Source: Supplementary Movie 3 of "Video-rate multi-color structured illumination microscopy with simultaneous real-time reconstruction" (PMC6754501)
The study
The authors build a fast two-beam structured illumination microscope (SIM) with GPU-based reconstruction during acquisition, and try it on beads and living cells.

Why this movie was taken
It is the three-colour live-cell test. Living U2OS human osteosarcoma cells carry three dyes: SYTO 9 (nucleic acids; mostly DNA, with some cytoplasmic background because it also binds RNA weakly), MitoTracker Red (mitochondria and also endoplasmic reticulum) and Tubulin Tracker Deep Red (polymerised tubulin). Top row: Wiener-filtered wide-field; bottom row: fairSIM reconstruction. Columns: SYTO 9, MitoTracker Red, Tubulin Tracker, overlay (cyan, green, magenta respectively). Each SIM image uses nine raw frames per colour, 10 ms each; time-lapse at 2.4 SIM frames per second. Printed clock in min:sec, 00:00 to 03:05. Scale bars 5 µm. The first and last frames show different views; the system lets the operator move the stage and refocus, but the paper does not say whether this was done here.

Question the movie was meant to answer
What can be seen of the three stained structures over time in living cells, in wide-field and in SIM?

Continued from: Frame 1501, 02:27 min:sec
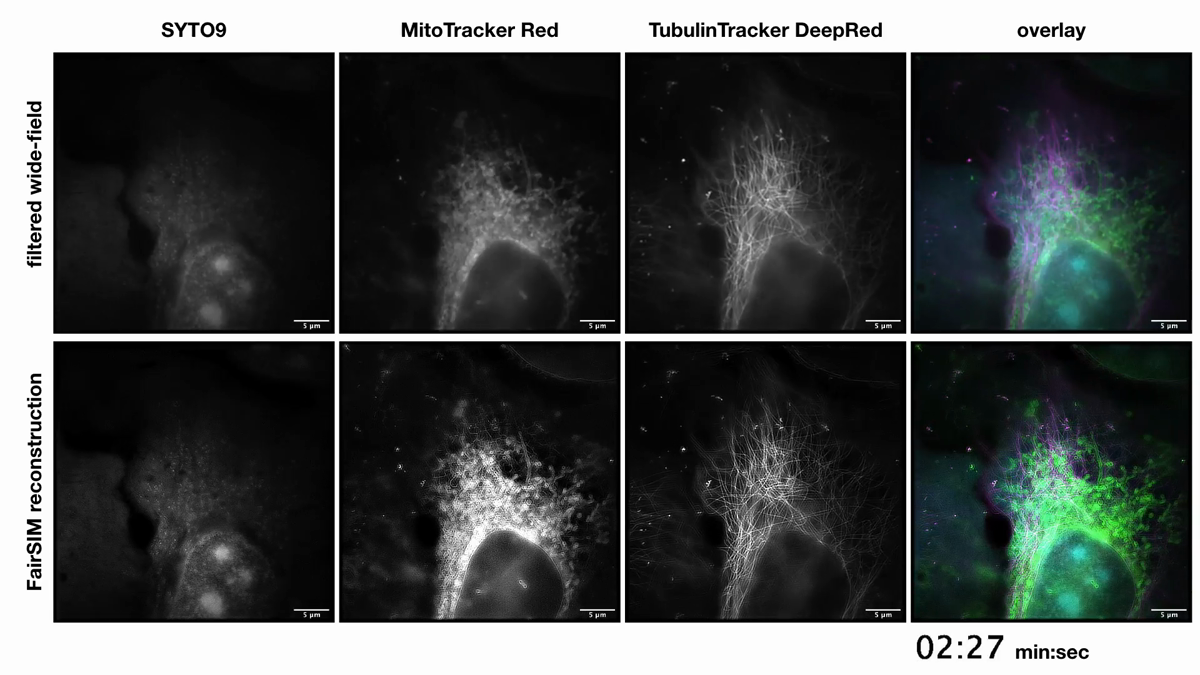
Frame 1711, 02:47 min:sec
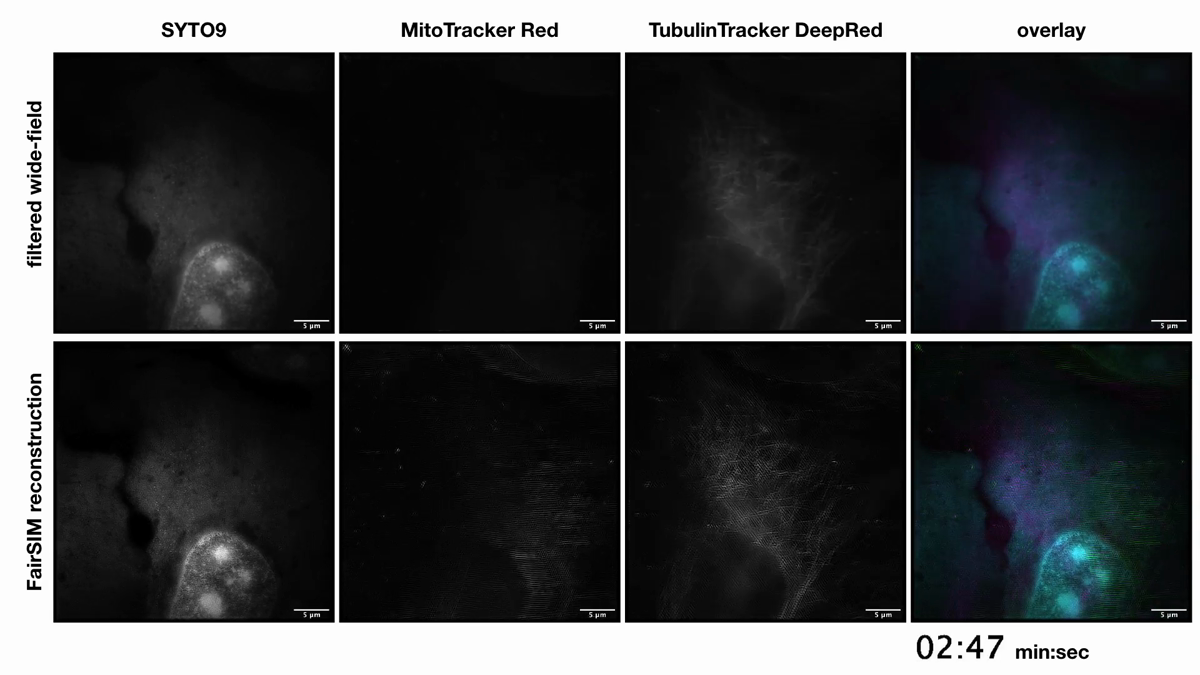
Nucleic-acid staining strengthens in this newly exposed cell, repeating the rise seen in an earlier one. By about 02:37 SYTO 9 has gained roughly 25% in the nucleus, with a clearer chromatin mesh and bright rim, and about 15% in the cytoplasm, with little further gain. The long-exposed cell across the cleft loses a few per cent over the same time, so brighter illumination is not the cause, and microtubules stay mostly sharp, so focus alone is unlikely. Meanwhile the streaks along the mitochondria-rich flank give way to smooth haze and their overlap with MitoTracker vanishes within several seconds. Cationic SYTO 9 may leave mitochondria that light has depolarised and then bind nucleic acid in nucleus and cytoplasm. Loss of MitoTracker quenching could contribute, and because both compartments rise, the movie does not show net movement from one to the other.

MitoTracker falls steeply by 02:33, lasts longest on the nuclear side toward the edge of the view, and is almost gone by 02:44. Before they fade, mitochondria shift no more than about 0.2 µm in five seconds. Microtubules dim more slowly along fixed paths, again favouring bleaching.

The altered filament pattern at 02:47 is not remodelling. SYTO 9 shows the nucleus in place while the tubulin-channel nuclear shadow has shifted and MitoTracker is striped, so the stage probably moved between exposures.

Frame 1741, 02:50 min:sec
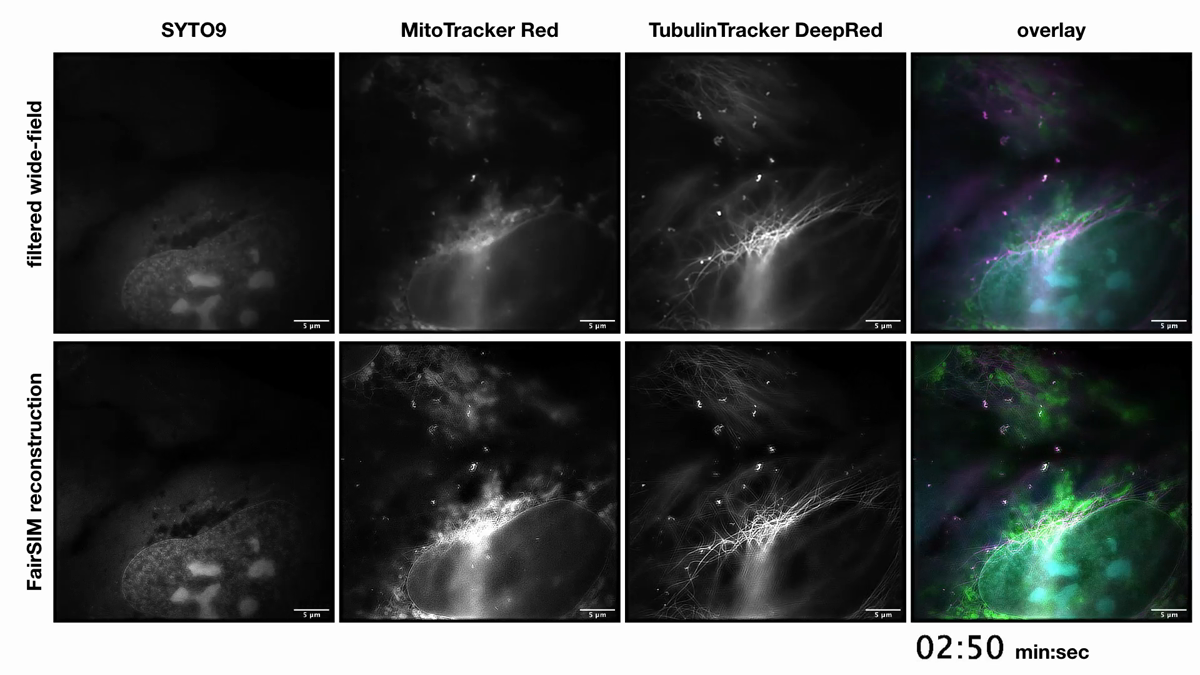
Another interphase cell takes the exposed cell's place, as stage movement ends by about 02:50, so its strong MitoTracker and microtubule labels are again not recovery. Microtubules cross densely along one nuclear flank and fan along it; a centrosome may lie there, though no single focus is clear. MitoTracker marks a thin envelope and ER with crowded mitochondria on that flank. From there, a blurred band in both channels crosses the nuclear area, probably cytoplasm in a nuclear groove above or below focus.

SYTO 9 marks a faint chromatin mesh and thin rim, and several irregular probable nucleoli far more strongly. Here, however, its cytoplasmic haze has dark gaps that appear to overlap the MitoTracker-rich flank. That does not support mitochondria as the initial SYTO 9 store in this cell; exclusion or quenching by MitoTracker would fit better.

Some spots lie in the dark gap before the neighbouring cell, supporting dye deposits over organelles. They appear in both MitoTracker and tubulin at roughly the same ratio as the filaments do, so tubulin-dye bleed-through may supply part of their MitoTracker signal.

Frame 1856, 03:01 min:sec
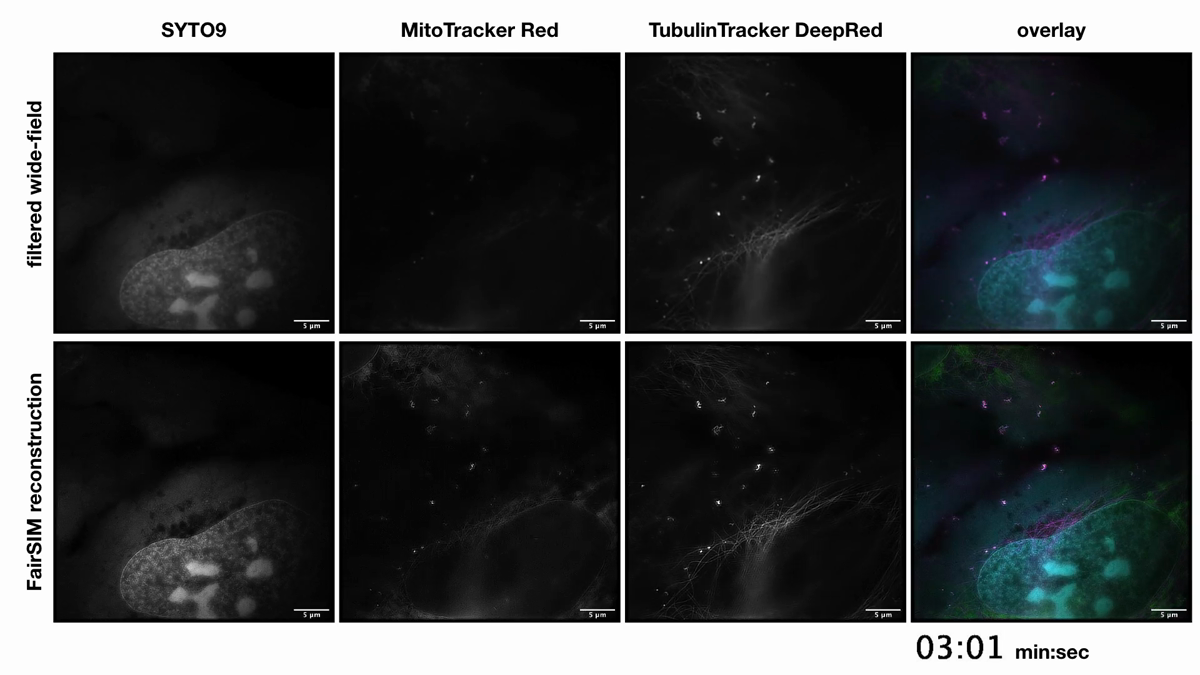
SYTO 9 rises modestly in this cell too. The cytoplasm gains about 20–25% by 02:53, while the nucleus gains only about 12% over the whole interval. The chromatin mesh and rim were already there at 02:50; they blur between about 02:53 and 02:55 and sharpen again by 02:56, when part of the nuclear gain appears in a single step. A brief focal change therefore explains the blurring and probably part of the nuclear rise, though not the steady rise before it.

The cytoplasmic gaps along the flank partly fill as MitoTracker fades, leaving smaller dark specks, perhaps vesicles. The larger and earlier gain in cytoplasm could reflect relief from MitoTracker quenching or dye released from membranes there; the small nuclear gain may come from continued uptake or light-driven dye entry, from a source not seen.

The sharp rim reveals a shallow nuclear indentation where microtubules converge and the blurred band begins, strengthening the groove interpretation.

MitoTracker drops steeply by 02:56 and is nearly gone by 02:59, its remainder following the microtubules along the flank. Microtubules dim more slowly; the extra curved filaments at 02:53 recede by 02:56, matching the focal change rather than growth.

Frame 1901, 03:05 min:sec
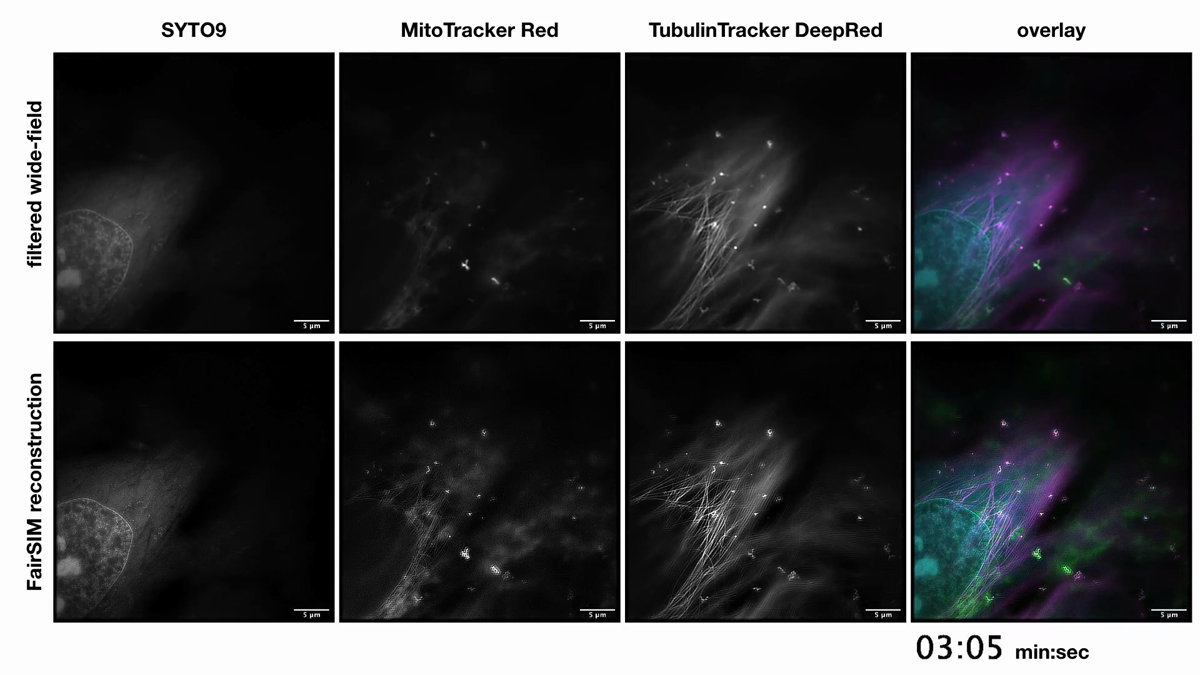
The stage has carried the view along the same interphase cell. At 03:02 SYTO 9 still shows the old nuclear position while the tubulin channel shows one about 15 µm away, and by 03:03 the view settles on a rounded nuclear end. Chromatin mesh and rim are clear there almost at once and show no further rise, as expected if this nucleus had already been exposed. Strong microtubules and clumped, partly ring-like mitochondria beside it again suggest that earlier losses were local.

Microtubules sweep along the nuclear flank and cross near its tip, then fan toward the cell edge. They hold their paths, while MitoTracker leaves the mitochondria steeply within two seconds, again favouring bleaching. By 03:05 the remaining MitoTracker signal near the nucleus follows individual microtubules and most tubulin-channel spots. ER aligned on these tracks is possible, but bleed-through of the tubulin dye explains both together, so spots shared by both channels do not firmly indicate double-stained deposits. Two compact MitoTracker masses beyond the flank persist and are much weaker in tubulin, so bleed-through does not explain them; they are probably aggregated dye.

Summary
Interphase U2OS cells keep chromatin inside an intact nucleus, while microtubules organise the cytoplasm around it and, in animal cells generally, guide mitochondria and ER. The movie scans across neighbouring cells rather than following one: the view changes around 00:03–00:05, 00:31, 00:48, 01:01–01:04, 01:41, 02:00–02:07, 02:24, 02:47 and 03:02. Several moves only shift along the same cell, so some nuclei are seen twice (for example before and after 01:41). SYTO 9 shows chromatin mesh, a bright rim and probable nucleoli. Microtubules bundle beside nuclei and fan into wider cytoplasm, while mitochondria and ER crowd the same flanks. Within each view these arrangements hold, apart from focal shifts such as 00:37 and 00:53.

The main change over time is in the labels. In each fresh view MitoTracker halves in about 2–5 seconds and Tubulin Tracker in about 5–12, along fixed paths. Loss is strongest at the centre of the view, and previously unseen parts of the same cell are bright again (00:32, 01:01, 01:41), so local photobleaching is likelier than organelle collapse, although local photodamage remains possible. Large differences in nuclear SYTO 9 mostly follow uneven light, and its even jumps at 00:15–00:17 and 00:36–00:38 were probably changes in excitation. Smaller rises, about 10–25%, follow exposure in several views. No division, clear organelle transport or microtubule growth is visible; in the views checked, mitochondria mostly stay within about 0.2 µm for the seconds they last.

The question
The movie answers this partly. It clearly shows what can be resolved: at 00:00, 01:28 and 03:05, SIM separates filaments and sharpens chromatin texture that wide-field blurs, and at 01:04 it resolves an ER-like tubular mesh and rounded mitochondria. Microtubules and chromatin can be followed for some 10–35 seconds per view, but MitoTracker often only for seconds, after which its faint remainder follows microtubules and may be tubulin-dye bleed-through. Dynamics are poorly answered, because bleaching, focal drift, uneven light and view changes dominate, and a taxane-based probe may itself still the microtubules. Stage movement during acquisition produces streaks and patterned artefacts (00:48, 02:06, 02:24), and colours recorded in turn can show different positions, so those frames cannot be read as structure. First and last frames show different views.

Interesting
SYTO 9 rises modestly after exposure begins (01:04–01:15, 02:27–02:37, 02:50–02:56), in nucleus and cytoplasm together, while a long-exposed neighbour at 02:27–02:47 does not brighten. In the second case its early cytoplasmic grains partly coincide with MitoTracker and then vanish. Light may release dye from mitochondria or drive uptake, or MitoTracker loss may relieve quenching. The rise is moderately certain, its cause is not. Test SYTO 9 alone, varying light dose, with a membrane-potential reporter.

Mitochondria often look rounded or ring-like when first viewed (01:04, 02:09, 03:03). This could mean fragmentation or swelling from dye or culture stress before imaging. Confidence is moderate; scattered light or earlier exposure is not excluded. Compare unstained cells expressing a matrix fluorescent protein, with and without each dye.

One nucleus encloses a membrane-rich pocket beside a microtubule focus (00:52–01:01). A centrosome could be indenting the envelope, as forces between microtubules and nucleus can do. The pocket is fairly certain, the centrosome a guess. Test with 3D SIM, lamin and pericentrin labels, and nocodazole without taxane dye.

